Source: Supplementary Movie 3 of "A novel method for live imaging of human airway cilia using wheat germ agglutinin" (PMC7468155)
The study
The authors stain the cilia of freshly removed, unfixed mouse and human tracheae with a fluorescent lectin, wheat germ agglutinin (FITC-WGA), and film ciliary movement in place on the tissue with a high-speed camera.

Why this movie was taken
It shows the luminal surface of a tracheal sample from a patient who had radiation therapy before laryngectomy; other movies show mouse, undamaged human and post-tracheotomy tracheae. FITC-WGA binds sugar chains on the cilia surface, so brighter grey marks stained material. Single greyscale panel, 60x water-immersion lens. The legend mentions transmitted and epi-fluorescent light; this panel looks like fluorescence, but that is not stated. Scale bar 20 µm. Playback is 0.6x real speed; the methods give capture at 50 or 125 frames per second, and the rate for this file is not stated (0.6x would fit 50 if playback is 30). White arrows added by the authors are present in the last frame; the legend does not explain them.

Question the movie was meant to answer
How do the cilia move in this epithelium, and in which direction does each ciliated cell beat?

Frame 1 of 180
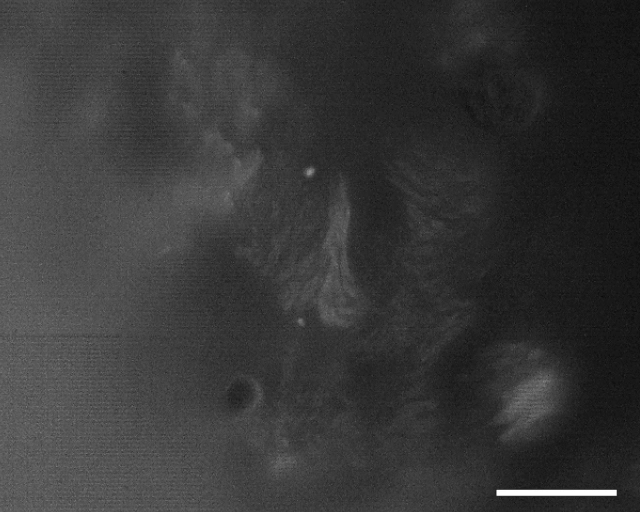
The luminal surface of this human trachea is lined by an epithelium in which multiciliated cells work alongside mucus-secreting cells. In healthy human airway, each ciliated cell carries some 200-300 motile cilia, about 6-7 µm long, driven by axonemal dynein. Basal bodies aligned by planar polarity make neighbouring cells beat the same way, so that together they carry mucus toward the larynx. FITC-WGA binds sugars (N-acetylglucosamine and sialic acid) on the ciliary surface, but it can also label mucus. The movie asks whether cilia in this irradiated epithelium still move, and whether neighbouring cells share a beat direction.

Here the labelled cilia form separate patches rather than an even carpet. Fine strands lean obliquely in the patch beside the central tuft, fan differently across the opposite side, and form a striated, brighter clump in an isolated patch near the scale bar. The central tuft is roughly 25 µm long, too long for single cilia, so it probably combines cilia of several cells or cilia with adherent mucus. Weakly stained gaps may be cells without cilia, as radiation damage could produce, or surface lying out of focus. The differing tilts hint at disturbed alignment, but one frame catches cilia at arbitrary stroke phases and cannot establish beating or its direction.

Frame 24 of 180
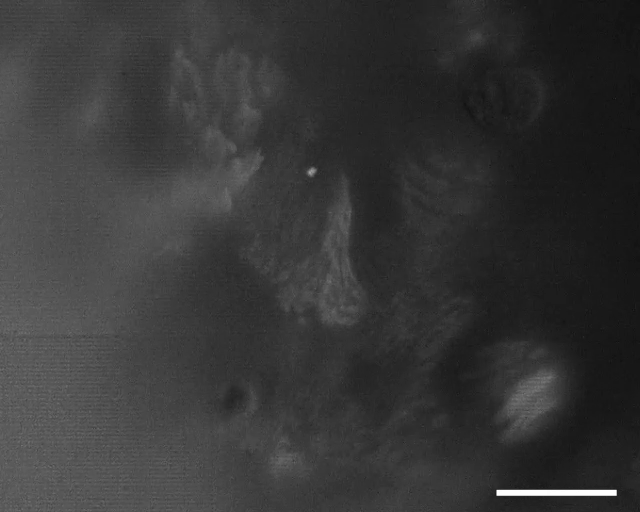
Cilia on several of these irradiated cells still beat, so dynein-driven motility has survived here. Over roughly half a second, if capture was at 50 frames per second, the strands beside the central tuft repeatedly change tilt and sharpness, and those on the opposite side spread and retract about every seven frames. The tuft keeps its outline and place to within a few tenths of a micrometre, which fits cilia or stained mucus held together better than freely sweeping cilia. The core of the clump near the scale bar also stays put, but a stained bead in its fringe creeps outward for about ten frames and snaps back within roughly one, at frames 7 and 18. That sawtooth is what a slow and a fast stroke would produce, although a tether recoiling could look similar.

The bright particle near the tuft's tip swings by up to 2 µm, pauses almost still from about frame 10 to 16, then swings again and ends within 0.3 µm of its start. It is probably tethered to mucus or cilia and driven by nearby strokes, so it shows local agitation without net transport. Poorly aligned strokes could cause this, but so could tethering alone.

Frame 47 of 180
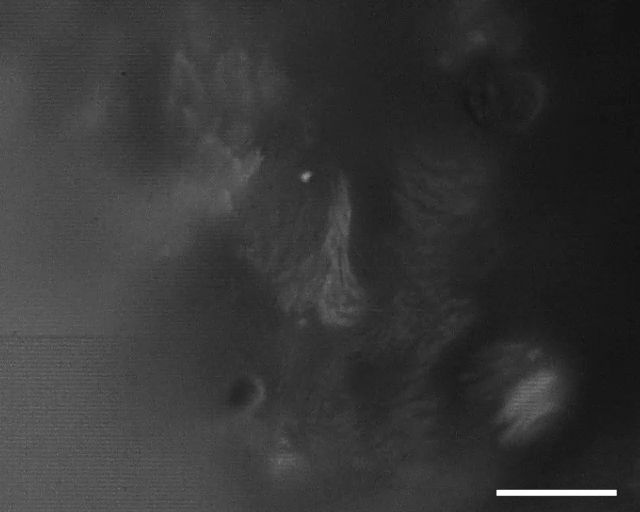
Beating continues in this irradiated epithelium, but over about another half second (assuming 50 frames per second) it still agitates the surface more than it carries anything along it. The bright particle near the tuft's tip is drawn obliquely away from the tip over three to four frames, then thrown back nearly 3 µm in two (frames 28-30), streaking along its path at about 100 µm/s. In airway cilia the effective stroke is generally the faster leg, so it may point toward the tuft's tip here, unless a stretched tether supplied the snap. The particle then settles into movements of under about 1 µm from roughly frame 38, and ends only about 1 µm from where it began. A dark, rounded body across the patch beside the tuft, perhaps a shed cell or debris, rocks by about 2 µm along a similar oblique axis. It sinks back gradually and jumps forward at frame 34, so it too is probably tethered and driven by local strokes.

Strands in the patch beyond the particle change contour and blur while its folded margin stays put, as cilia moving through focus from a fixed base would. Beside the clump near the scale bar the fringe bead again snaps back, at about frames 29 and 41, so some cilia there move while the bright core stays matted.

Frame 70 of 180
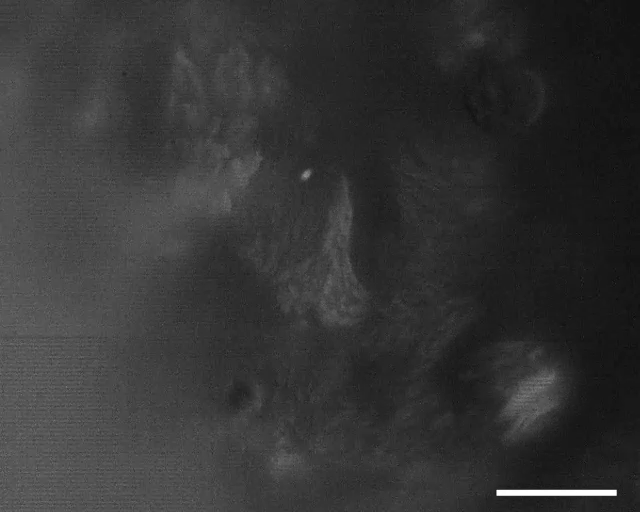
Cilia between the particle and the folded sheet beside it beat rhythmically, and the load they move springs back instead of travelling. The particle repeats its oblique path about every seven frames, near 7 Hz if capture was 50 per second. It swings up to 2.6 µm and finishes within roughly 0.3 µm of its start. Each return toward the tuft's tip takes about three frames and each retreat about four. The quickest return covers over 2 µm in two frames and smears the particle along its path midway, at frame 59, so the smear is fast passage toward the tip. A faster leg in one direction is what an effective stroke toward the tip would give, though tether recoil could add to it. Successive frames follow the motion smoothly through each cycle, so much faster beating is not being missed.

The sheet's scalloped lobes brighten and blur on a slightly slower cycle, a little over eight frames, so they are probably driven by their own cilia rather than by the particle's. The dark body takes about ten frames per cycle and the clump's fringe about eleven. Neighbouring patches therefore beat at different rates, not just out of step. The tuft and the clump's core still hold their places.

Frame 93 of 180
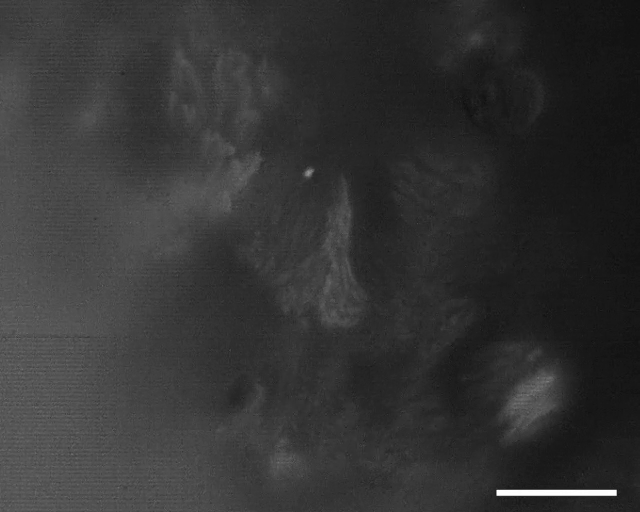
The cilia keep beating in place, and the patches on either side of the tuft cycle at close to the same rate, though not as one sheet. The bright particle hardly moves until about frame 80, with shifts of under about 1 µm along its path. It then swings up to 2.3 µm again, for a net shift of only about 0.5 µm. The strands opposite keep their seven-frame cycle through this lull, spreading toward the tuft and drawing back by about 2 µm, so the lull belongs to the particle's side and is not a general stop. Two slightly different beat rates pulling on one load could produce such waxing and waning, or the tether may slacken.

Once the particle swings again, the strands opposite spread as it moves toward the tuft's tip, so the two motions partly oppose each other here. That could mean phase-shifted strokes, different beat axes or mucus coupling the patches. The strands take slightly longer to draw back than to spread, as if their stronger stroke were toward the tuft.

The particle's path varies sideways, which fits an elastic tether better than a rigid hinge. The sheet keeps its slower tempo, and the tuft and clump core remain anchored.

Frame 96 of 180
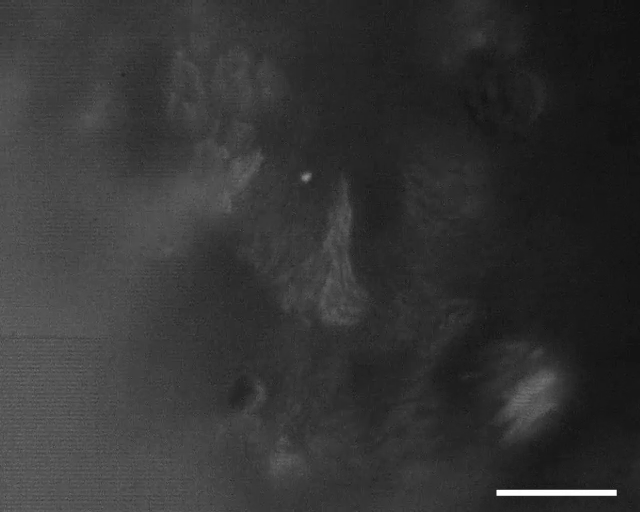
Successive frames resolve part of a beat, and the patches on either side of the tuft are out of step. The particle is pulled about 1 µm obliquely away from the tuft's tip in one frame (roughly 50 µm/s if capture was at 50 per second), moves only slightly further in the next, then starts back. Meanwhile the strands opposite keep drawing away from the tuft, their near edge retreating roughly 1.5 µm and still going after the particle has turned. This favours a phase lag between the patches over strict opposition, though different beat axes or slack in the mucus tether could also produce it.

The particle's slowing and reversal within three frames fit its seven-frame cycle. This outward leg is brisk, but earlier swings returned toward the tip about twice as fast at their quickest, so the outward leg is more likely the recovery side of the cycle.

The fringe beside the clump smears and reshapes on its own slower cycle, while the clump's core and tuft hold their places.

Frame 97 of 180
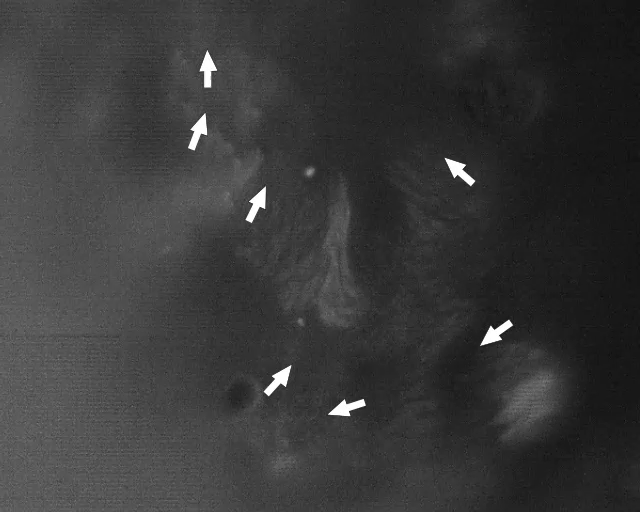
This frame brings the authors' reading of the beat, not a new moment: the movie has returned to its first frame, with arrows added. The particle, the strands, the small speck by the tuft's base and the overall brightness all match frame 1, so the jump from the previous frame is a cut and measures no ciliary speed.

The seven arrows probably mark each patch's effective stroke, and if so, this irradiated epithelium beats without a shared polarity. The three on the particle's side agree within about 25 degrees, roughly following the tuft's base-to-tip direction. The arrow across the tuft tilts toward it, about 50-75 degrees away from them. The arrow beside the dark body points almost opposite to the one at the clump. It also runs about 150 degrees against the arrow between them, whose head lies only about 10 µm from its own. In the earlier frames the faster legs already went these ways: the particle toward the tuft's tip, the dark body in its forward jumps, and the fringe bead in its snaps. That supports the arrows as stroke directions, with the caveat that tether recoil could also be fast.

Locally aligned but mutually conflicting strokes would dissipate force and help explain why loads rock without travelling. Radiation might cause this through cell loss and misaligned basal bodies, but one field cannot show that.

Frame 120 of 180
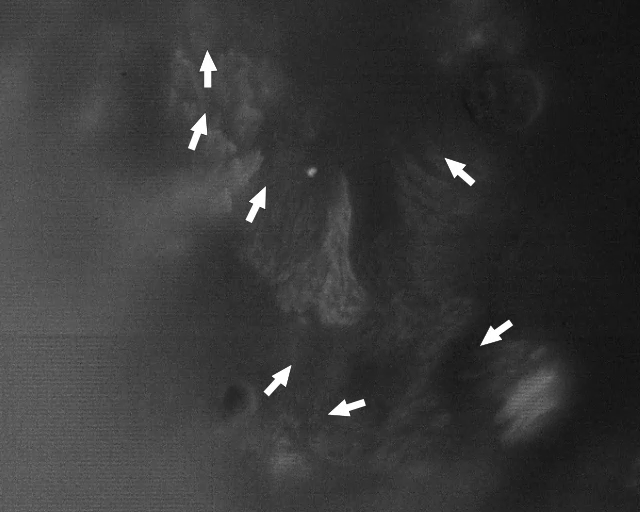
The loads move fastest in the directions the arrows point, which gives the arrows independent support as stroke directions. This stretch shows the opening frames again, so it adds no new beating, but the arrows can now be compared with the motion. The fringe bead near the clump creeps against its arrow for about ten frames, then jumps 2 µm or more along it within about one frame, twice. The dark body sinks away from its arrow's head and jumps about 1 µm back toward it at frame 111. It ends this interval at the end away from the head. The bright particle swings up to 2 µm roughly along the adjacent arrow, pauses mid-way, and returns to within 0.3 µm of its start. In airway cilia the effective stroke is generally the faster leg. A stretched mucus tether recoiling after a slow push could give the same asymmetry, so the match is strong but not proof.

The particle lies near the tuft's tip at both ends of this interval, yet the strands opposite were spread at the start and are drawn back by about 1 µm at the end. The two patches therefore keep no fixed phase and probably beat at slightly different rates. The tuft and clump core stay anchored, as matted cilia would.

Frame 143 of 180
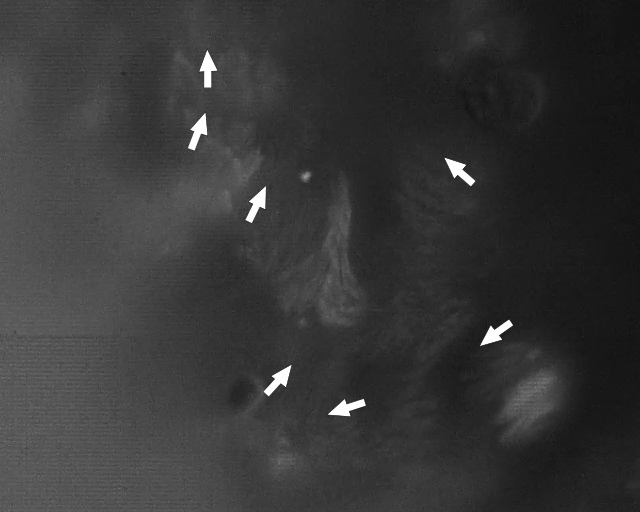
The cilia drive their loads along the arrows quickly and let them back slowly, with no sign that they carry anything along the surface. These are again earlier frames repeated under the arrows. The bright particle is drawn obliquely away from the tuft's tip, then thrown nearly 3 µm back toward it in two frames (124-126), with a streak midway that lies close to the neighbouring arrow. It is then nearly quiet, shifting by less than about 1 µm along its path from about frame 134, and ends roughly 1 µm from its start. That lull is real in the successive frames, so the drive on this load waxes and wanes. Two groups of cilia at slightly different rates, or a slackening tether, could do that.

The dark body jumps toward its neighbouring arrow's head at frame 130 and rocks on, ending about 1 µm closer to the head than it began, still within a reversible excursion. The fringe bead by the clump snaps along its arrow at about frames 125 and 137, on a slower cycle than the particle's.

The tuft and clump core remain anchored. Because this footage repeats, it cannot show that beating lasts longer than the first pass did.

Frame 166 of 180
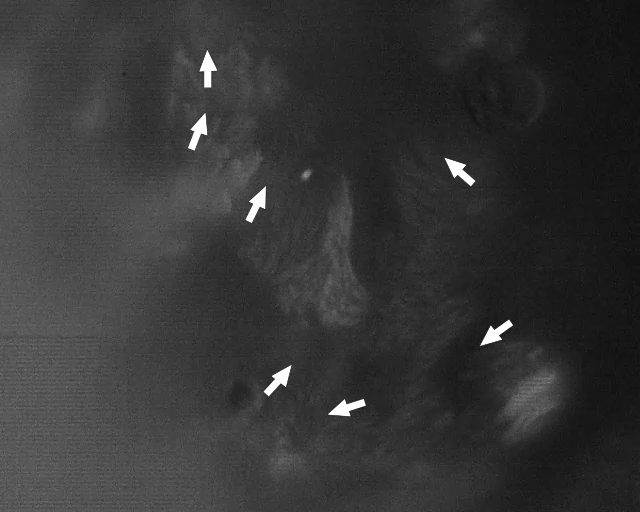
The cilia beside the tuft cycle steadily, and the load they push goes nowhere. In this repeated stretch the bright particle runs through its oblique path at a seven-frame tempo, swings up to 2.6 µm, and finishes within about 0.3 µm of its start. Its full swings return after the lull, so the drive fluctuates rather than failing. At frame 155 the particle streaks roughly parallel to the neighbouring arrow. The frames on either side place it first at the far end and then near the tuft's tip, so the streak is fast passage in the arrow's direction.

The folded sheet beside the particle also shifts faster in its arrows' direction than back, but on a slower cycle of a little over eight frames. The dark body, at about ten frames, and the clump's fringe, at about eleven, keep still slower tempos. Cells within a few tens of micrometres therefore differ in rate as well as direction, which would prevent a lasting shared wave.

The tuft neither widens nor loosens: its outline and fine strands stay as they were while its neighbours move. It is either matted or not motile. The clump's core likewise stays put.

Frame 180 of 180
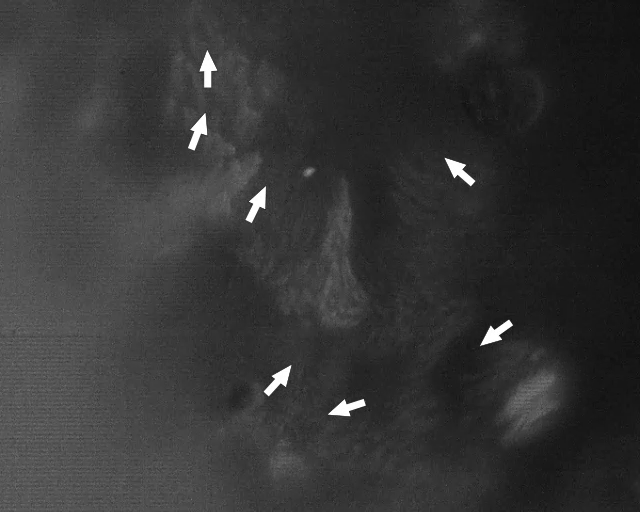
The movie ends part-way through its second showing of the same cilia, still beating in place. The bright particle shifts by less than about 1 µm at first, while the strands opposite draw back twice, seven frames apart, and fan out in between. It then swings about 1.5 µm away from the tuft's tip and is thrown back nearly 2 µm in two frames, for a net change of about 0.6 µm. It streaks midway through that return, at frame 179, as it did in earlier fast returns, so rotation is not needed to explain the streaks. The looped strands at the tuft's base keep their form throughout.

The recording thus holds 96 different frames, about 1.9 s at 50 per second. Within that time motility clearly survives, at roughly 4-8 Hz depending on the patch, and the faster legs agree with the arrows. Little transport is evident, probably because loads are tethered and the patches differ in both stroke direction and rate. No single field can attribute this to radiation.

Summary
Multiciliated airway cells clear mucus when dynein bends their cilia, strokes are asymmetric and neighbouring cells share a polarity. In this irradiated trachea the first two survive in the patches that move, but the third seems to be lost between patches and net clearance is not evident. The movie holds only 96 different frames (about 1.9 s if capture was 50 per second); frames 97-180 repeat frames 1-84 with arrows added. WGA-labelled cilia lie in separate patches around a tuft about 25 µm long. Strands flanking the tuft spread and retract about every seven frames, near 7 Hz. Other patches keep their own rates: the folded sheet about 6 Hz, the dark rounded body about 5 Hz, the fringe of the clump about 4-4.5 Hz and the patch between the last two nearly 8 Hz. The bright particle near the tuft's tip swings up to 3 µm with quieter spells (about frames 10-16, 38-47 and 71-80), yet lies only about 1 µm from its start at frame 96, as a tethered load would. The tuft and the clump's core stay put to within a few tenths of a micrometre, probably matted, immotile or held by mucus.

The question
The movie answers how the cilia move, and goes some way toward direction. Successive frames follow each cycle, so the rates are not artefacts of sparse viewing, although they scale with the assumed frame rate. Loads beat back and forth with a slow and a fast leg: the particle takes about four frames out and three back, and a bead in the clump's fringe creeps for about ten frames and snaps back in roughly one. In the particle, dark body, sheet, fringe and the patch between the dark body and clump, and less clearly in the strands opposite the particle, the fastest movements run with the authors' arrows. In airway cilia the effective stroke is generally the faster leg, so this supports the arrows as stroke directions, which the legend does not state; recoil of a stretched mucus tether is the main alternative. The directions agree on the particle's side of the tuft and conflict elsewhere, nearly opposite between the dark body and clump. These are directions of patches or loads; the beat of every individual cell is not resolved.

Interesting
First, arrow directions agree along one patch but differ by about 150 degrees between arrowheads only about 10 µm apart, near the dark body, roughly one or two cell widths. Polarity may be kept locally and lost between patches. Confidence is moderate, since the faster legs match. In nasal polyps, vigorous beating with poor transport goes with reduced planar-polarity proteins [PMC10827508]. Faster filming of single cells, then basal-foot electron microscopy or planar-polarity staining in the same tissue, would test whether the same holds here.

Second, the patches differ in rate almost twofold within one field. The two flanking the tuft have similar tempos and drift in phase, so any coupling across the gap is weak. Confidence is high for the different rates, low for the cause: cell damage, mucus load and ATP supply could each slow a patch. Phase maps at higher frame rate, before and after washing off mucus, and compared with unirradiated tissue, would test it.

Third, the tuft and clump core hold their shape beside moving cilia. They could be mucus-bound cilia, immotile cilia or stained mucus. Confidence that they are anchored is high, but low for the cause. Washing with a mucolytic while filming, then staining for acetylated tubulin and mucins, would separate these.

